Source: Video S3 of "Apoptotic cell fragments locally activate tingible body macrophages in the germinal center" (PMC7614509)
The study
The authors use intravital two-photon microscopy of mouse inguinal lymph nodes to study tingible body macrophages (TBMs), the scavengers of dead cells in germinal centres (GCs), where many B cells die.

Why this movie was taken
It is part of the basic description of cell behaviour in the GC. It matches a figure panel from day 14 after immunization with HEL-OVA. The recipient is a CD169-Tom mouse: cells that have turned on the CD169 gene, and their progeny, are red (tdTomato), including subcapsular sinus macrophages (SSM) and macrophages in the follicle. Transferred SWHEL B cells are green (Kaede), OT-II T cells cyan (CFP); blue is second harmonic signal from the collagen capsule. Yellow can be red-green overlap; the matching figure also pseudocolours a B cell of interest yellow. The supplied frames show a labelled 3D view, GC outlined by a dashed line, seen from slightly different angles, so some changes are rotation. Whether a close-up follows is unsure. Stacks were typically taken every 30 s for 30-60 min; no clock is visible. Scale bar 100 µm.

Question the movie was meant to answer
What do GC B cells do over time, and how are they placed relative to the red macrophages?

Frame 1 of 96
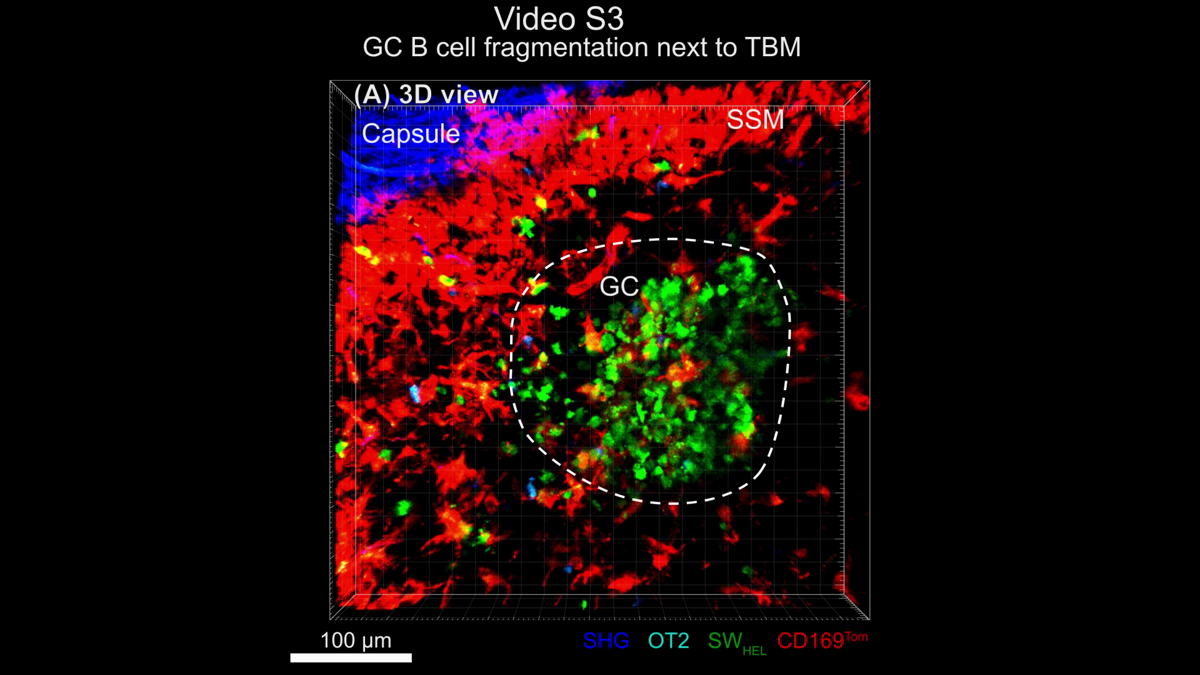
The germinal centre (GC) is a site of rapid B cell selection inside the lymph node follicle. From other work, GC B cells divide, mutate their antigen receptors and compete for antigen and T cell help. Many die by apoptosis, and tingible body macrophages (TBMs) engulf the remains before they leak self-antigens that could promote autoimmunity. The movie asks what these B cells do over time and how close a macrophage is when one breaks up.

At day 14 the response is well established: Kaede-labelled SWHEL B cells pack a GC roughly 200 µm across, with a few scattered outside. OT-II helper T cells are sparse. Beneath the collagen capsule, CD169-lineage macrophages form a nearly continuous sheet, the subcapsular sinus layer that meets incoming lymph. Within the GC, tdTomato-positive cells are instead few and spaced apart among the B cells, as expected of TBMs, so many B cells lie near one. Because tdTomato marks lineage, these cells need not express CD169 now.

Kaede and tdTomato overlap on several GC macrophages, which could mean engulfed B cell material, close contact, or simply cells stacked in depth. No death or uptake can be established from this single view.

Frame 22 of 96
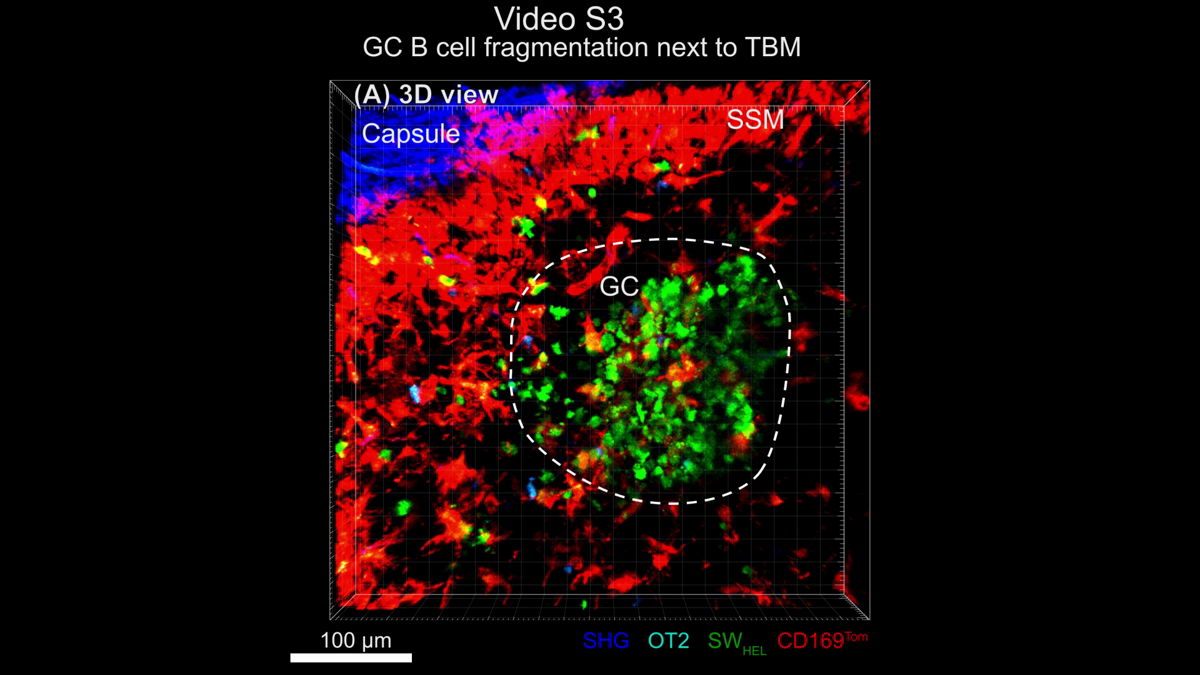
The germinal centre shows no visible change over this interval: every Kaede-labelled B cell, OT-II T cell and tdTomato-positive macrophage keeps its position and outline, including the scattered B cells outside the GC. This probably does not mean the tissue is at rest. In other intravital studies GC B cells crawl at several micrometres per minute and constantly change shape, so even a few successive stacks taken 30 s apart should show displaced cells. A whole population this still most likely means a single time point is being held on screen.

The interval therefore says nothing about B cell motility, death or macrophage uptake. The overlap of Kaede and tdTomato on GC macrophages is equally unresolved: its persistence here is not evidence of stable contact or retained cargo, because no biological time appears to have passed.

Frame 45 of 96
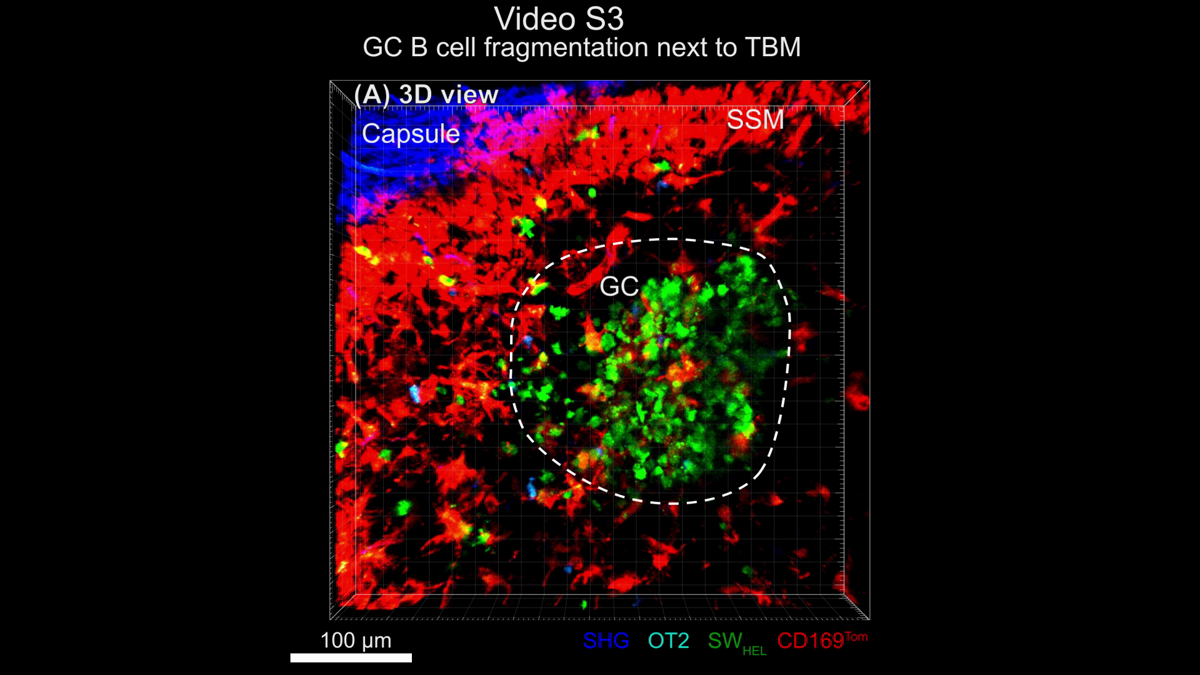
The germinal centre again shows no visible change: the Kaede-labelled B cells, OT-II T cells and tdTomato-positive macrophages all keep their positions and shapes, and none of the B cells visibly rounds up, breaks apart or enters a macrophage. Even the lone B cells outside the GC, which would be easiest to see crawling, stay put. This strengthens the earlier reading that one time point is being held on screen, rather than that the B cells have stopped moving.

The view therefore still informs only on placement. The macrophages in the GC sit apart from one another with B cells packed between them, so a dying B cell would probably have one within a few cell diameters. Whether the macrophages wait for such cells or move to them cannot be judged without elapsed time.

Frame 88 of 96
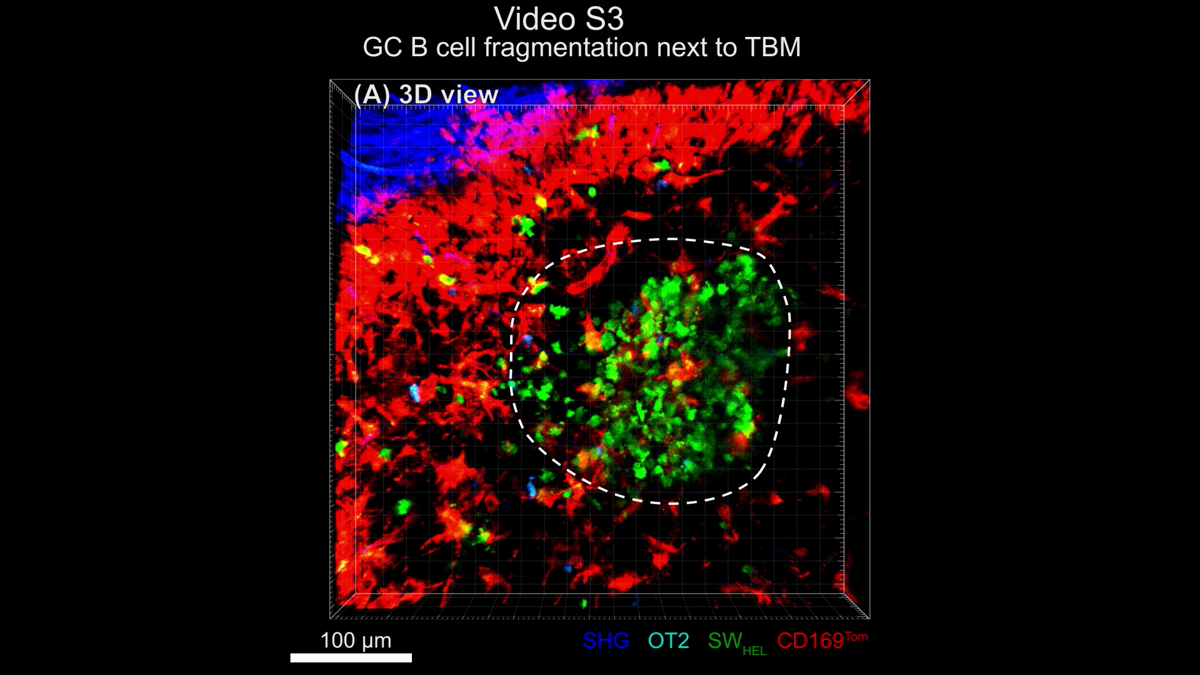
The germinal centre again shows no biological change. A lone Kaede-labelled B cell between the subcapsular sinus macrophages and the GC keeps exactly the same lobed outline, which a crawling B cell would be expected to remodel within a stack or two, so a single held time point remains the best explanation. No B cell visibly fragments and no macrophage visibly takes one up, so the death named in the movie's title has not been shown in this view.

The labelled B cells are unevenly placed, as they have been since the first frame. They cover only about 2–7% of the projected area in the 45 µm of the outlined GC nearest the capsule, against roughly 20–30% through most of the rest. That tissue is not empty, since a long, smooth tdTomato-positive structure crosses it, and its dark parts probably hold the host's own B cells and follicular stromal cells, which carry no label here. Some deaths and some of the macrophages' cargo could therefore come from cells this movie cannot show.

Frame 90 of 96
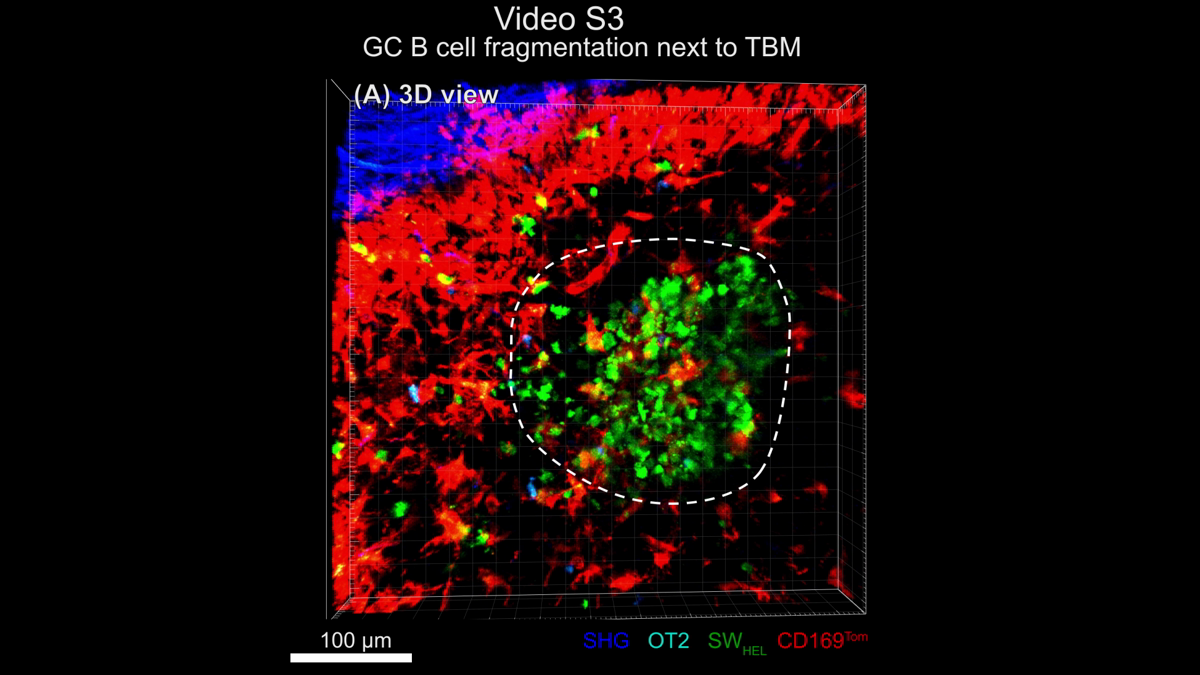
The germinal centre still shows no biological change. Its B cells, OT-II T cells and macrophages keep their shapes while the whole volume begins to tilt. The small, graded shifts, with some Kaede-labelled B cells outside the GC drifting one way and others the opposite way, fit cells lying at different depths in one rotating time point. They should not be read as crawling.

The tilt offers a first test of the Kaede–tdTomato overlap, since cells merely stacked in depth should slide apart, whereas engulfed B cell material should stay within its macrophage. A turn of only about 3° already separates the two kinds. On a macrophage at the capsule-facing edge of the B cell cluster, a Kaede-positive cell starts to emerge from behind or in front of the tdTomato outline, so part of that overlap was stacking. On a macrophage in the middle of the cluster, the Kaede spots keep their places inside it, as internal material would, though so small a turn leaves close contact open. No B cell visibly fragments or is taken up.

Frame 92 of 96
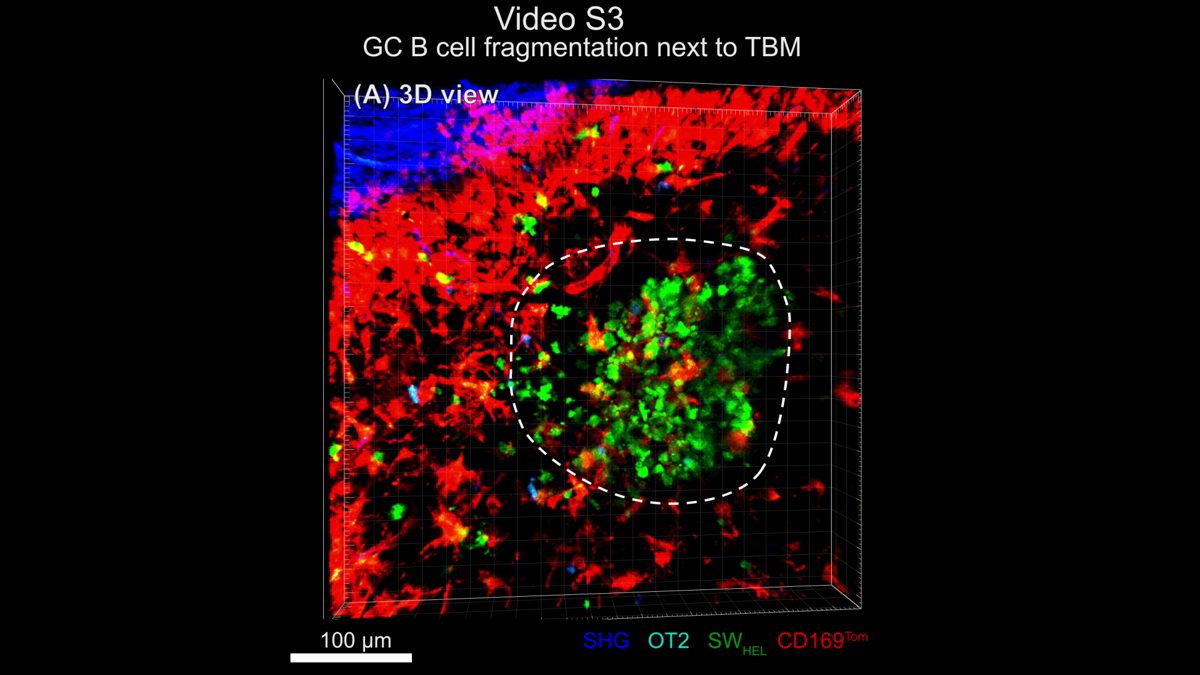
The germinal centre still shows no biological change: its B cells, T cells and macrophages keep their shapes as the same volume tilts further, and no B cell visibly breaks up or is engulfed.

The extra tilt changes the reading of the branched macrophage outside the GC and the irregular Kaede-positive cell beside it. They do not shift quite together: the gap between them widens by about 2 µm, so they lie at somewhat different depths and may not touch. The irregular cell also slides away from a second tdTomato-positive cell that covered half of it before the tilt and now covers about a quarter, which shows that this overlap was stacking. The Kaede patch on the branched macrophage stays, but its Kaede-only rim is slipping under or over the macrophage's edge, which fits a B cell or fragment lying against it at least as well as cargo inside it. The neighbour's lobed shape could belong to a crawling B cell or one breaking apart; only its behaviour over real time would separate these.

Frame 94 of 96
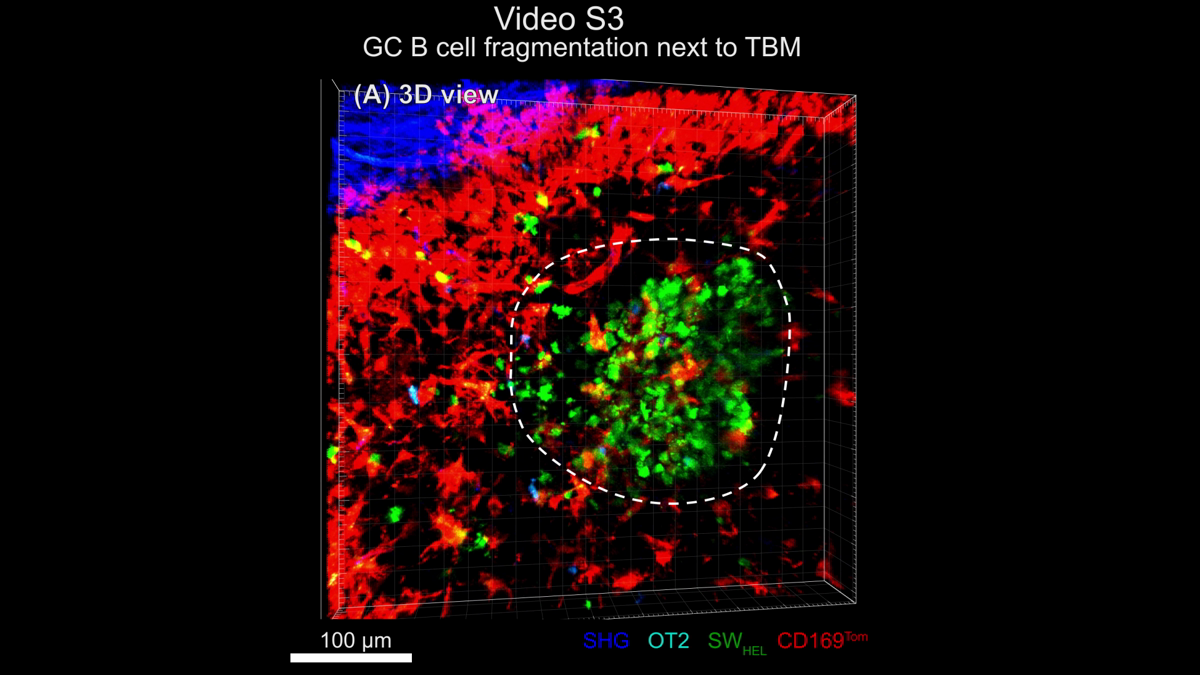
The germinal centre again shows no biological change: B cells, T cells and macrophages all keep their shapes while the same held volume tilts a little further, and no B cell visibly fragments or is engulfed.

Several Kaede-labelled cells in the subcapsular sinus macrophage layer still overlap with tdTomato almost completely. The tilt test is weak here, because the macrophage sheet is nearly continuous and a B cell above or below it would stay in line with tdTomato at almost any slight angle. Where the sheet ends, beside the GC, the test does work: a Kaede-positive cell that was about 40% covered is now only about 16% covered, so some of its overlap was stacking. The overlaps in the layer are compact, and the larger ones are about 10 µm across, the size of whole cells, so they probably mark intact B cells against, among or merely in line with the macrophages rather than digested cargo. From other work, memory B cells scan these macrophages for antigen (PMC6105623), and cells leaving the GC can enter the sinus and take antigen from them (PMC9072412), so some may be recent GC emigrants or memory cells; Kaede alone cannot tell.

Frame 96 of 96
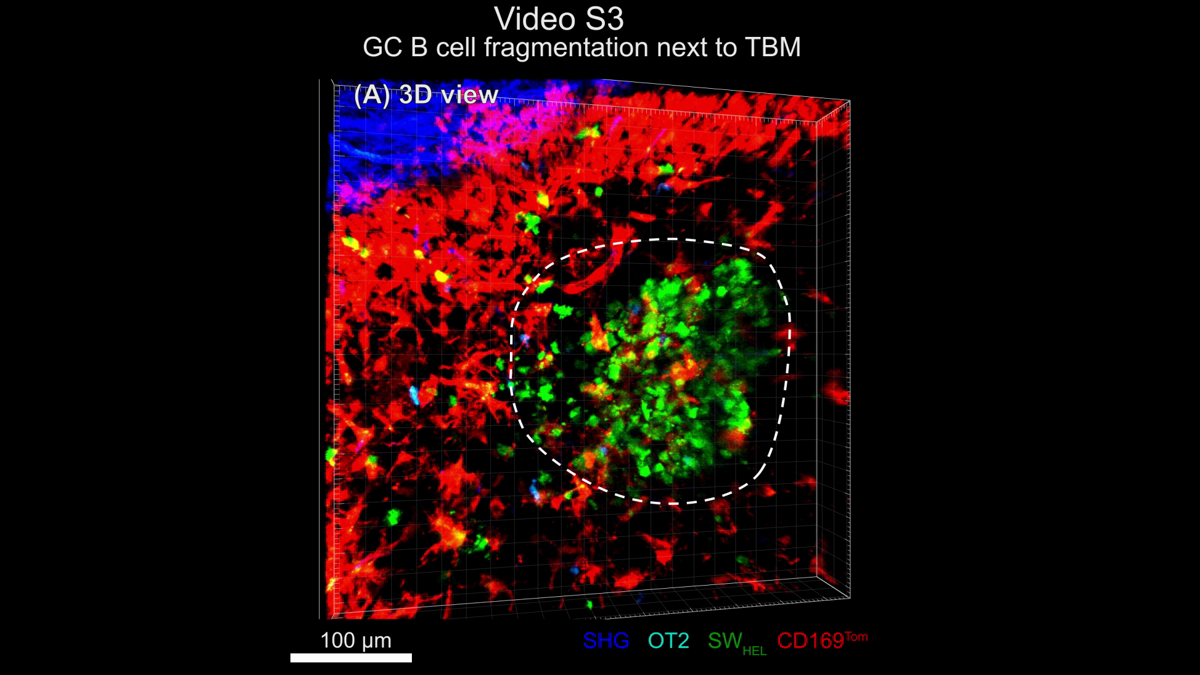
The germinal centre ends this sequence as it began: its B cells, OT-II T cells and macrophages keep their shapes while the same held time point tilts slightly further, and no B cell visibly fragments or is engulfed.

The turn, now about 12°, sorts the overlaps on GC macrophages. At the capsule-facing edge of the B cell cluster, a Kaede-positive cell that lay mostly within one macrophage's outline has slid almost clear of it while another B cell slides in, so much of that macrophage's overlap was whole B cells at other depths. In the middle of the cluster, a macrophage keeps two Kaede patches a few micrometres wide fixed inside its body, and a rounded Kaede body about 8 µm across stays at its edge. All keep pace with it to about 1 µm, which puts them within roughly 5 µm of it in depth. That fits pieces of dead B cells in phagosomes and one body held against the surface, though autofluorescent contents or a pressed-in live B cell could look similar.

These frames therefore support the placement half of the question, with spaced macrophages within easy reach of many B cells. How a B cell dies, and whether a macrophage moves or waits to collect it, remains unshown.

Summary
A germinal centre (GC) selects B cells and discards many. From other work, the discarded cells die by apoptosis and tingible body macrophages engulf them, which limits leakage of self-antigen. Here, at day 14, Kaede-labelled SWHEL B cells pack a GC about 200 µm across, OT-II T cells are sparse, and CD169-lineage macrophages form a nearly continuous subcapsular sheet but sit apart within the GC. From frame 1 to 88 no cell moved or changed shape. From 89 to 96 the same volume, about 50 µm deep, turned by roughly 12°, with cells keeping their shapes. No clock is shown, GC B cells crawl quickly in other studies, and companion movies of the study open with the same kind of held view, so this is most likely a single time point, not a resting tissue. The turn separated some Kaede–tdTomato overlaps, which were therefore cells stacked in depth. On a macrophage in the middle of the B cell cluster the overlap moved with the cell, as engulfed or tightly attached B cell material would.

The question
Partly answered: placement is shown, behaviour over time is not. Frame 1 shows several tdTomato-positive macrophages spread among the GC B cells, the clearest of them roughly 30–75 µm from their nearest neighbour in projection. Half of the Kaede signal in the cluster lies within about 16 µm of tdTomato and nearly all within about 36 µm, so many B cells have a macrophage within a few cell diameters. These are projected distances, and the turn showed that some apparent contacts are 20–30 µm apart in depth, so true distances are often larger. The on-screen title names B cell fragmentation next to a macrophage, but in no frame does a B cell visibly break up or get taken up. B cell crawling and death rates, and whether macrophages wait or move, cannot be judged from these frames.

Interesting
1. Labelled B cells leave the 45 µm of the outlined GC nearest the capsule almost empty (frames 1–96). They may favour one zone, or unlabelled host B cells and follicular dendritic cells may fill the rest. In another GC of the study (Video S1) labelled B cells reach close to the macrophage sheet, so the gap may be particular to this GC. The asymmetry is clear, its cause uncertain. Staining for CD21/35, IgD, CXCR4 and CD86 would tell.

2. Compact, cell-sized Kaede–tdTomato overlaps lie in the subcapsular sinus macrophage layer (frames 1–96). They may be memory B cells or recent GC emigrants contacting macrophages, which other work has seen (PMC6105623, PMC9072412); stacking is also possible, and a cell at the sheet's edge did partly uncover. Confidence is low. Single optical sections, memory markers and tracking would test this.

3. A macrophage in the middle of the B cell cluster holds Kaede patches a few micrometres wide, with a rounded Kaede body of about 8 µm at its edge, and all move with it through the turn (frames 88–96). They may be B cell remains in phagosomes and a body being taken up. Close association is likely, uptake uncertain. By contrast, a branched macrophage outside the GC and the lobed B cell beside it drifted about 3 µm farther apart, so their contact is doubtful. Time-lapse with a caspase-3 reporter, plus staining for phagosomes, would test uptake.

